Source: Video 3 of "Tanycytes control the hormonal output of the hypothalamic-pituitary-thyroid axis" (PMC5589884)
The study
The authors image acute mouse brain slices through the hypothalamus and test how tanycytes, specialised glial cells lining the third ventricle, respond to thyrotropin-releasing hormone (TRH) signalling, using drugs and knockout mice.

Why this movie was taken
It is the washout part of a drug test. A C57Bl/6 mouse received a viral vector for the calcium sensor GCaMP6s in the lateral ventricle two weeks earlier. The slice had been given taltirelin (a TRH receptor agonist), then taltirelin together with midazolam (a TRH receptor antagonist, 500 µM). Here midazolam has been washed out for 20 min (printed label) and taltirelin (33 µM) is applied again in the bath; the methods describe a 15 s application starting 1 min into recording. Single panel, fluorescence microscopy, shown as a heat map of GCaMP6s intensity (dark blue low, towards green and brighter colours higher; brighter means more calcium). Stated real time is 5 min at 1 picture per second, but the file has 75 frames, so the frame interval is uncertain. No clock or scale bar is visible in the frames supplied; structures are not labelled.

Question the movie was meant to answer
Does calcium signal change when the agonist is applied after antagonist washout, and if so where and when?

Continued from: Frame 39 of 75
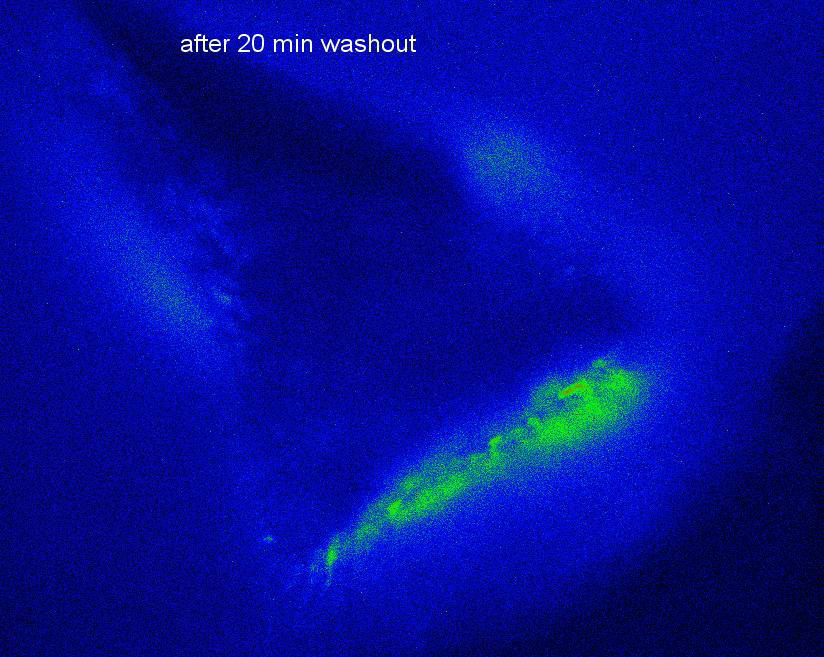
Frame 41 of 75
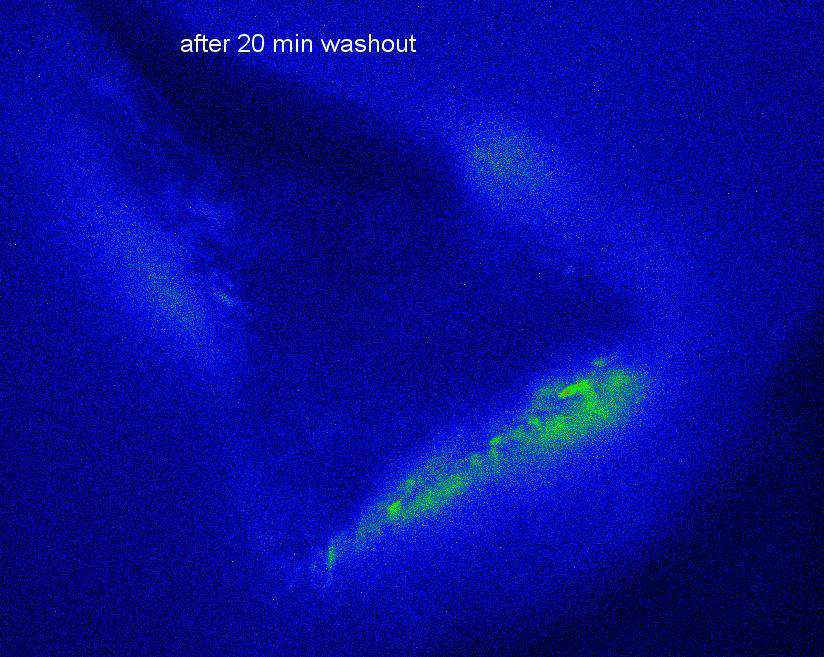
The floor tanycytes keep clearing calcium, now with similar progress in the early cluster and in the zone beside the side-wall corner. GCaMP6s thins in both over two successive frames while the wall patches hold roughly steady, so bleaching or a focus change alone would not explain the fall. About 80 s after the label went off (at roughly 4 s per frame), the layer is still above rest, so residual receptor drive is probably still slowing the pumps' return to baseline.

Compact bodies stand out more as the signal around them drops. One lies within the early cluster, so early onset does not by itself predict early recovery, as I had suggested; sensor content, focus depth or clearance capacity probably matter too. The brightest ventricular-face profile persists, but the stretch of it that was brightest earlier has now clearly faded, leaving one end as the most intense part, so its own slow decline continues.

The tiny spot beyond the slender end dimmed and vanished within two frames, so it was not a sustained response.

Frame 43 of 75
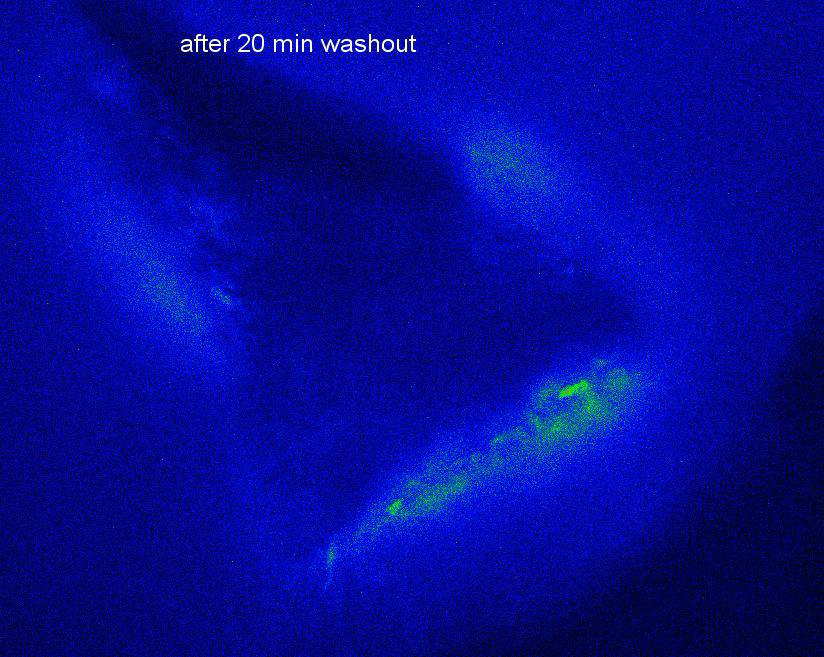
The floor tanycytes continue to clear calcium across the whole layer, at much the same pace as before in the main clusters and faster in the stretch between them. GCaMP6s dims in both the early cluster and the zone beside the side-wall corner, and the stretch between them is nearing the background glow, so the active layer is starting to separate into two regions. The wall patches stay about as bright, which argues against bleaching. About 88 s after the label went off (at roughly 4 s per frame), receptor drive is probably weak enough for pumps to dominate. GCaMP6s's steep calcium dependence could also make a steady decline look faster as calcium leaves the sensor's sensitive range.

The late-rising mid-floor profile has almost merged into the layer, while the one nearer the corner has lost some of its peak but stays brightest. Two late responders thus recover at different rates, again suggesting that clearance capacity, sensor content or cell health matters as well as onset time.

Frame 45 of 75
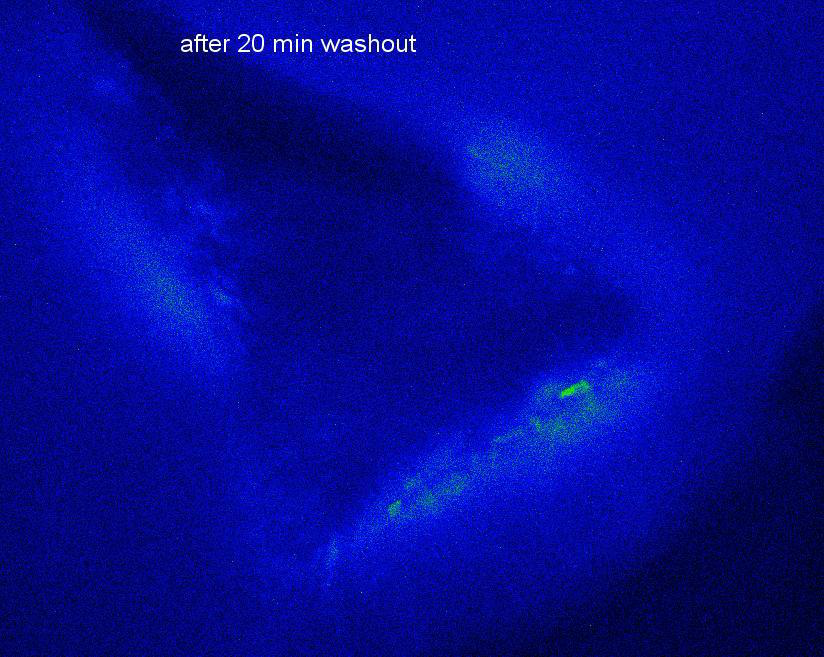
The floor tanycytes are nearing the end of their calcium response, and the layer is now resolving into a few individual holdouts. GCaMP6s falls over both frames. The cells closest to the side-wall corner have dropped almost to the surrounding glow, the early cluster has broken into several small bodies, and the slender cell at the opposite end has become faint but can still be made out. The patch behind the frayed wall stays steady while the floor falls, so bleaching is unlikely; the opposite patch is slipping back toward its level before the drug.

About 96 s after the label went off (at roughly 4 s per frame), most cells probably have little receptor drive left, and pumps are returning calcium to stores and out of the cell. Recovery reaches both ends before parts of the middle, so no simple sweep is apparent. The brightest ventricular-face profile fades more slowly than its neighbours, making slow clearance or high sensor content likelier than continued agonist exposure, which those neighbours would share.

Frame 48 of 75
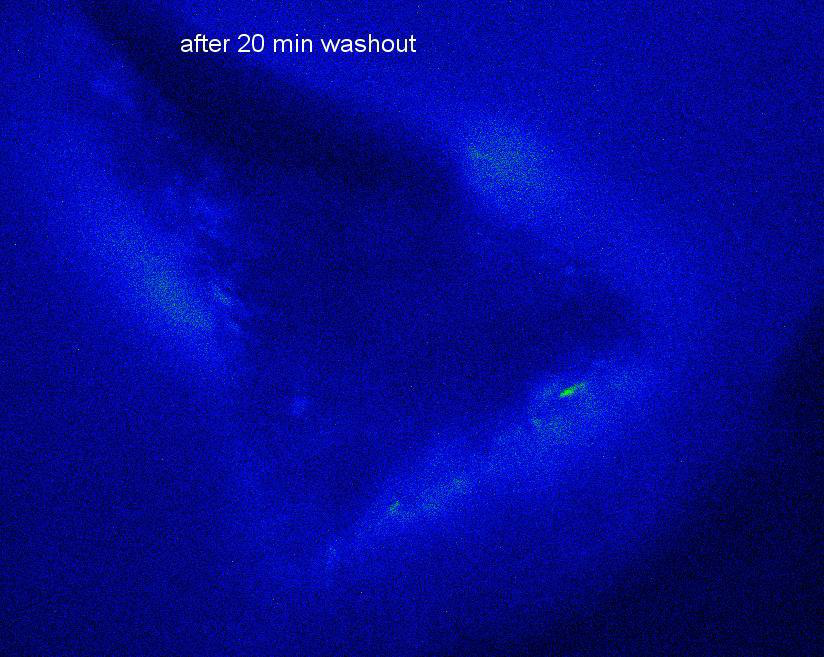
The floor tanycytes have cleared most of their calcium, and the broad response is giving way to a few small remnants. GCaMP6s drops in the early cluster, the stretch between the two active regions and the zone beside the side-wall corner, with smaller steps by frame 48. That slowing suits calcium approaching its resting level about 108 s after the label went off (at roughly 4 s per frame), as pumps face little remaining release. The wall patches change little and the frayed wall is no softer, so the fall is unlikely to be bleaching or focus.

One small body in the early cluster is still visible but shrinking. The brightest ventricular-face profile has also narrowed and shortened, so it too is probably recovering, only later, which makes a permanently calcium-loaded, damaged cell less likely. The slender end cell persists faintly.

A diffuse spot in the ventricle appears only at frame 48, probably drifting material.

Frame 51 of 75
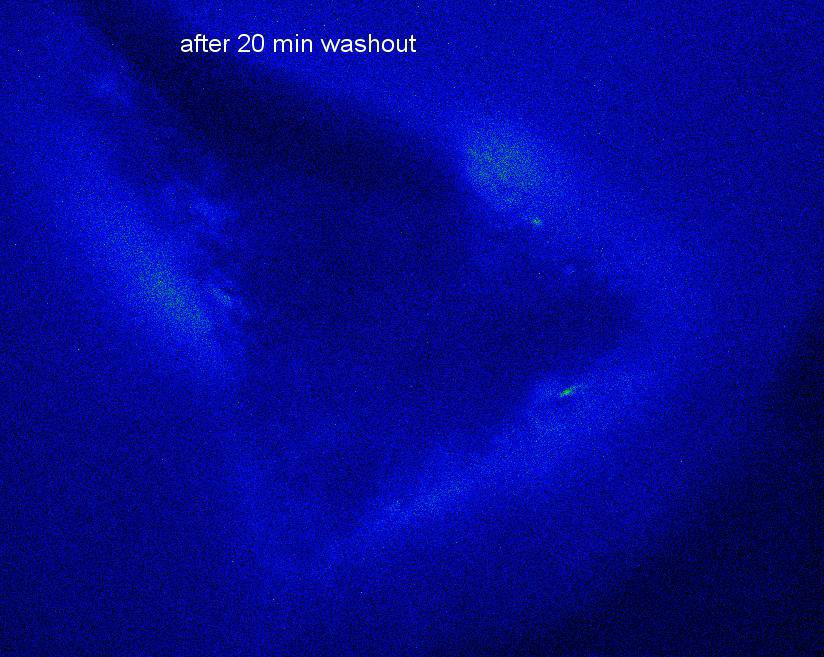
The floor tanycytes have nearly finished recovering, and individual cells are blending back into a low, smooth glow along the layer. GCaMP6s keeps falling in small steps. The last body in the early cluster is faint but visible at frame 50 and barely distinguishable by frame 51, and the slender end cell has faded into its surroundings. The wall patches stay steady, so calcium clearance explains this better than bleaching. About 120 s after the label went off (at roughly 4 s per frame), receptor-driven release has probably almost ceased. The remaining glow could be resting sensor signal or a small calcium elevation.

The brightest ventricular-face profile shrinks and dims further but remains the clearest holdout, which supports slow recovery over permanent calcium loading.

A compact spot appears beside the opposite wall patch only at frame 51. It could be a local calcium transient or debris, and must persist to count. The diffuse spot in the ventricle was gone by frame 49, as expected of drifting material.

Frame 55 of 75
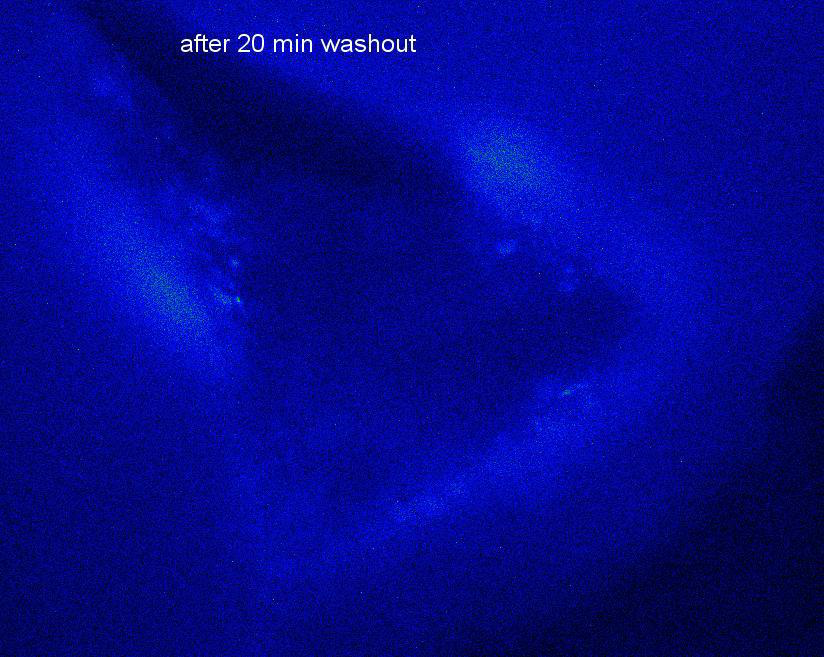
The floor tanycytes are almost back at rest, and calcium now changes little from one frame to the next. GCaMP6s along the layer settles into a low glow, with a slightly brighter patch toward the slender end that probably reflects residual calcium or more sensor. About 136 s after the label went off (at roughly 4 s per frame), release has probably come close to its resting balance with pumping into stores and out of the cell.

The last holdout on the ventricular face dims steadily and is only a faint streak by frame 55. Its decline, long after its neighbours', strengthens the case for a living profile that clears calcium slowly.

The compact spot beside the opposite wall patch faded by frame 53, so it was not a sustained response. A frayed-wall spot flared at frame 53 and dimmed within a frame, repeating the earlier local flicker. A small body near the opposite wall appears only at frame 55, where a slight focus shift or drift could explain it.

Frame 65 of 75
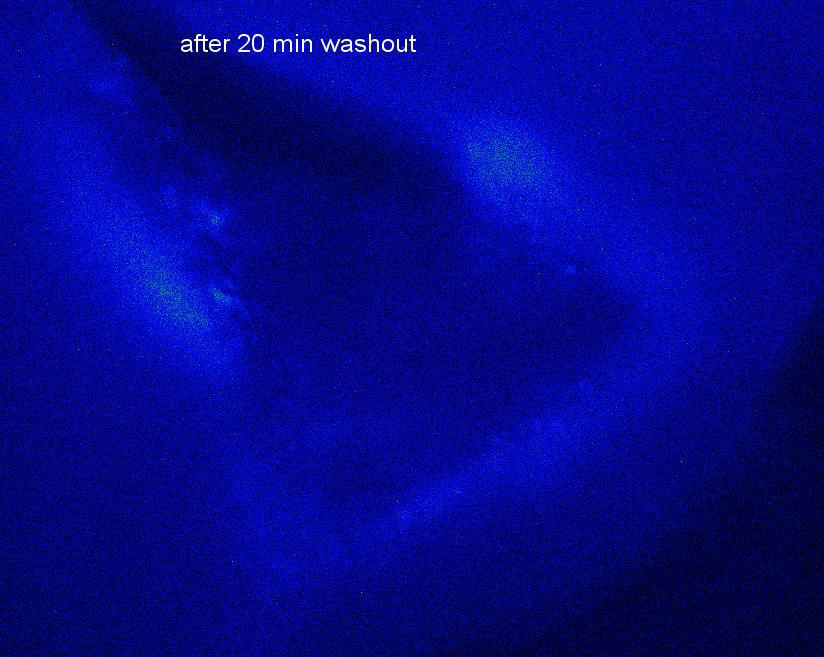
The floor tanycytes have completed their calcium response. GCaMP6s along the layer is now a low, smooth glow that has come back to the level it held before the drug. The last holdout on the ventricular face keeps fading and reaches its own starting level shortly before frame 65, so even this slow profile clears its calcium, which argues against permanent loading of a damaged cell.

About 176 s after the label went off (at roughly 4 s per frame), no second rise has appeared. Receptor-driven release has probably ended, through taltirelin washout or desensitisation, leaving pumps to balance resting leak. The wall patches remain steady.

The small body near the opposite wall, seen at frame 55, persisted to frame 57 and was gone by frame 60. It was therefore not a single-frame artefact, but a local transient and drift both remain possible. Frayed-wall fragments still flicker without a sustained response.

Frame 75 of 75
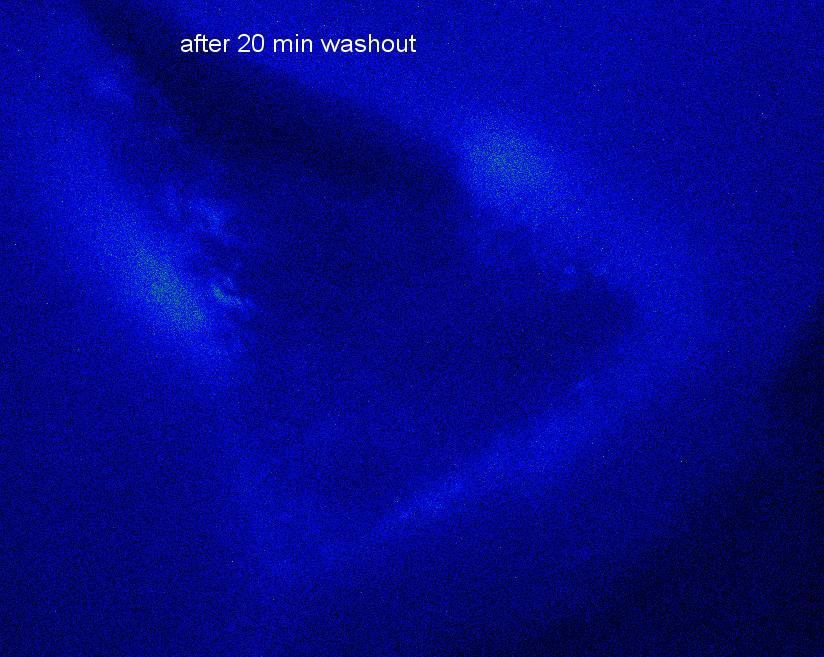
The floor tanycytes stay at rest to the end of the recording, about 216 s after the label went off (at roughly 4 s per frame). GCaMP6s there remains a low, smooth glow and the last holdout no longer stands out, so calcium clearance is complete, with no second response.

The wall behind the frayed surface, steady until now, shows a diffuse rise that starts at frame 70, peaks sharply at frame 71 and decays almost to its earlier level by frame 75. The tissue does not move and the opposite patch does not change, so this fast rise and slower decay is probably a spontaneous calcium transient in out-of-focus cells; a direct taltirelin response is unlikely so late. A frayed-wall fragment flared separately at frame 68.

Overall, taltirelin evoked a delayed, reversible calcium response centred on the ventricular floor after washout. In the companion recordings of this slice, taltirelin alone evoked a response of nearly the same timing and strength, and only scattered sites brightened under midazolam, so the block appears largely reversible.

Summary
Tanycytes of the third-ventricular floor have their cell bodies at the cerebrospinal fluid and, from other work, send processes through the median eminence to end-feet near portal vessels. They carry both a TRH-degrading enzyme and TRH receptor 1 (PMC6603095), so they could sense TRH and regulate how much reaches the pituitary. TRH receptors typically act through Gq and IP3 to release stored calcium, which GCaMP6s reports.

The floor stayed quiet for about 80 s (times assume roughly 4 s per frame). The taltirelin label was on from frame 16 to frame 20, and calcium began rising at frame 21, about 20 s after the label came on. Within two further frames the response covered nearly the whole floor, and it peaked around frames 27-28 (about 104-108 s). The tissue beneath brightened with it, much more than the ventricle above, so the processes probably took part. Recovery was visible by frame 32, most calcium had cleared by frame 48 (about 190 s), and the layer was back at its starting level by about frame 58 (about 230 s). Clearance thus took far longer than the rise, probably because pumps worked against fading receptor drive.

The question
Yes: calcium rises in the tanycyte layer of the ventricular floor after the agonist is applied. Frame 1 shows the dim baseline, frames 21-23 the onset, frame 28 the plateau, frame 45 advanced recovery, and frame 75 the return to baseline. The patch behind the frayed wall stayed level during the floor response. The opposite patch brightened only modestly from frame 25 to about frame 41, within the range it had at frame 1, and did not do so during an equally strong floor response before midazolam; baseline fluctuation is likely. A general brightness change or bleaching is therefore an unlikely explanation.

The movie answers whether, where and when clearly, apart from the uncertain frame interval. Companion recordings of the same slice settle much of the pharmacology. Before midazolam, the floor response began at the same frame and had nearly the same size and course. With midazolam present, only scattered sites and a faint floor signal brightened, from about frame 24. The block was thus strong, incomplete and largely reversible in this slice. Display scaling may differ between files, so exact recovery cannot be read off, and the movies alone cannot show that tanycyte TRH receptors act directly.

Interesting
1. Small profiles on the ventricular face rose late, became the brightest sites (frame 35), and one recovered last (frame 45). That one crossed a fixed brightness level nearly two frames (about 7 s) after most of the floor. The same profile also responded before midazolam, and late but clearly under it, so it is a resident structure and not debris. Slower clearance, more sensor, or weaker sensitivity to the antagonist could explain it. Ratiometric imaging with a cell-integrity dye and tanycyte marker would help.

2. Slender cells at the end away from the side-wall corner peaked early (frame 25) and dimmed early, suggesting differences among floor tanycytes. The same order appears in the recording before midazolam, and the tissue did not measurably move, so the pattern is reproducible in this slice. Confidence in its cause is low, as drug access may differ. Faster volumetric imaging, reversed bath flow, and blocking gap junctions or ATP receptors could separate local access, intrinsic differences and recruitment.

3. The wall behind the frayed surface brightened diffusely at frames 70-71 and decayed almost fully by frame 75, long after the floor response. The fast rise, slower decay and absence of tissue movement favour a spontaneous calcium transient, with moderate confidence; which cells it came from is unknown. Longer recordings with vehicle controls, a calcium-insensitive reference and cell-type markers would test it.

